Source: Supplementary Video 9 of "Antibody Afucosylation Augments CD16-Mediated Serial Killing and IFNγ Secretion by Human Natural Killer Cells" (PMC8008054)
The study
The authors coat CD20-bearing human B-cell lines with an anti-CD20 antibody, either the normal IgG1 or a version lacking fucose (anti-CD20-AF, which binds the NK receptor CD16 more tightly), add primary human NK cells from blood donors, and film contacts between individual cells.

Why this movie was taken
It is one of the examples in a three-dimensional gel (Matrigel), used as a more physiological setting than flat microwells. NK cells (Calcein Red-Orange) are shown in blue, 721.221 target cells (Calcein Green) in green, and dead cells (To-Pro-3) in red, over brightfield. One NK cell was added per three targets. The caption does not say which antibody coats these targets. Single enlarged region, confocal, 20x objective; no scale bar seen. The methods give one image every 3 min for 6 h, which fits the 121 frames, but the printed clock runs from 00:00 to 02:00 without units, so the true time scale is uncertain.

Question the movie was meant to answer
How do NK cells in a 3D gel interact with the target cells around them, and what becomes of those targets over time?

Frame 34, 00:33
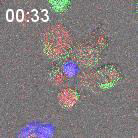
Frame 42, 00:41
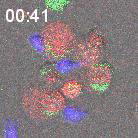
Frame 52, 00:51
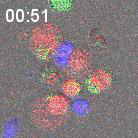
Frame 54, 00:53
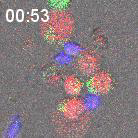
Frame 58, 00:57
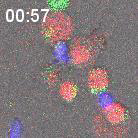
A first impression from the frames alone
Dead targets keep a pole of calcein beside a To-Pro-3-filled body for most of the movie. Seen: the middle target loses most of its calcein in one or two frames but keeps a sharp crescent, first on its underside, away from the NK cell lying at its upper flank. The crescent stays through To-Pro-3 entry and until about 01:40, then weakens by 01:49-02:00. Similar residual poles appear on the other victims, on different sides of each cell, which argues against channel misregistration. Established: free calcein should leave a ruptured cell rapidly. Inference: part of the cytoplasm was probably sealed off by a membrane, as a repair bleb, an apoptotic bleb or an organelle cluster, before the rest leaked. A polar compartment opposite the synapse would suggest damage that spreads from the contact and is walled off. Binding of dye to fixed protein is an alternative.

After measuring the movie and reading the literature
Killed target cells keep a dye-filled pole
After natural killer cells rupture their targets in gel, many dead targets keep a patch of the live-cell dye at one side of the stained body, in one case for nearly four hours; incomplete release of this dye from killed cells was already known.

What cannot be tested comes first. Whether the leftover dye is sealed in, held by organelles or bound needs bleaching, detergent or markers; none exists here. The angle test for a far-side rule came out random overall.

What is seen is solid. When the middle target is lysed, its integrated calcein falls to about a third between frames 27 and 30. A crescent remains inside its own outline while To-Pro-3 fills the rest, with little green in the red body. It exceeds an empty-window null until about frame 105 and is at background by 111-120. At about 3 min per frame that is nearly four hours. A live neighbour also dims by half, so the late fading is not informative.

All three measured victims in this movie have stable poles, in different directions at once, which excludes channel shift. In three other gel movies 14 of 27 dead-cell tracks pass the same stability test, against 0-5% of empty windows. So about half do not pass, and tracks are not all separate cells. Two microwell movies could not serve as controls.

The first reader's geometry is right for this cell. Measured from the cell outline, the crescent starts 112-156 degrees from the NK cell and later swings round. I first measured it as lateral, from a later frame, and withdraw that. In Video 6, 4 of 4 stable poles also lie on the far side. But over all 20 poles with an NK direction there is no bias (mean cosine 0.03; 6 far, 7 near), and nine stricter ones agree. The timing of this test is crude, so damage spreading from the synapse and being walled off is neither shown nor excluded; I give it about 10%.

The ordinary account suffices: calcein is incompletely released by NK-killed cells, staying in debris and apoptotic bodies over hours (PMC4619620), and partial-then-slow loss is described in microwells (PMC2980494). Fig. 3B shows such caps without comment; the text passages, Figs. 2 and 5 and the supplement do not discuss them. What is left as new is the spatial form: one stable pole of dye beside a To-Pro-3-filled body. That the body is nucleus and the pole cytoplasm is inference.

This is a confirmed observation and a new case of a known kind. Its main use is as a caution: in these gel movies, green left on a cell does not mean that it is alive.

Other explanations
1. Compartment walled off on the side opposite the synapse. For: the middle target's pole starts 112-156 deg from the NK cell, and in Video 6 all 4 of 4 stable poles lie 148-170 deg from the NK contact (p 0.0026, chosen after the fact, some tracks long after the contact). Against: over all 20 stable poles with an NK direction the mean cosine is +0.03 (p 0.87), 6 at >= 135 deg and 7 at <= 45 deg; the stricter set of 9 gives +0.20, inside the random range -0.46 to +0.45. This angle test is weak: it starts at red onset, which misread the middle target, and some tracks are not separate victims. A far-side bias is neither shown nor excluded. About 10%.
2. Separate cell or debris at another depth. For: one plane; the target had a lower lobe at frames 24-26. Against: the crescent arises inside the target's outline during its dye loss and stays with it. About 8%.
3. Misregistration, overlay masking, noise or NK dye bleed-through. Against: different directions at once, additive red, nulls, negative G-B over NK cells. About 2%.
Sealed versus bound dye cannot be separated.

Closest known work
PMC4619620 (passages opened), nearest: live imaging of calcein-loaded targets killed by NK cells; calcein stays in debris of lysed CHP134 and in apoptotic bodies of K562, the latter over a 4 h film. 721.221 is used in its assay comparison. Same: incomplete release over hours. Left as new: a single stable pole beside a To-Pro-3-filled body, in 721.221 in gel, in about half of tracks.
PMC2980494 (passages opened): NK kills show either near-complete calcein loss or a partial drop (<75%) then slow leakage. Same: partial then slow loss; differs: whole-cell intensity, no pole in the passages read.
PMC3931818 (passages opened): streptolysin O on blebs and protrusions, with clear demarcation of permeabilised and intact compartments. Makes a walled-off compartment plausible; different agent and cells.

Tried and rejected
Channel shift, overlay or clipping, and noise: rejected. My first claim that the middle target's pole was lateral to the NK cell: withdrawn after measuring from the cell outline at onset. A general far-side rule: not supported over 20 poles, though Video 6 alone favours it. Microwell movies as controls: not usable. Nine stable-pole counts were not merged into separate cells by hand, so track counts are upper guides only.

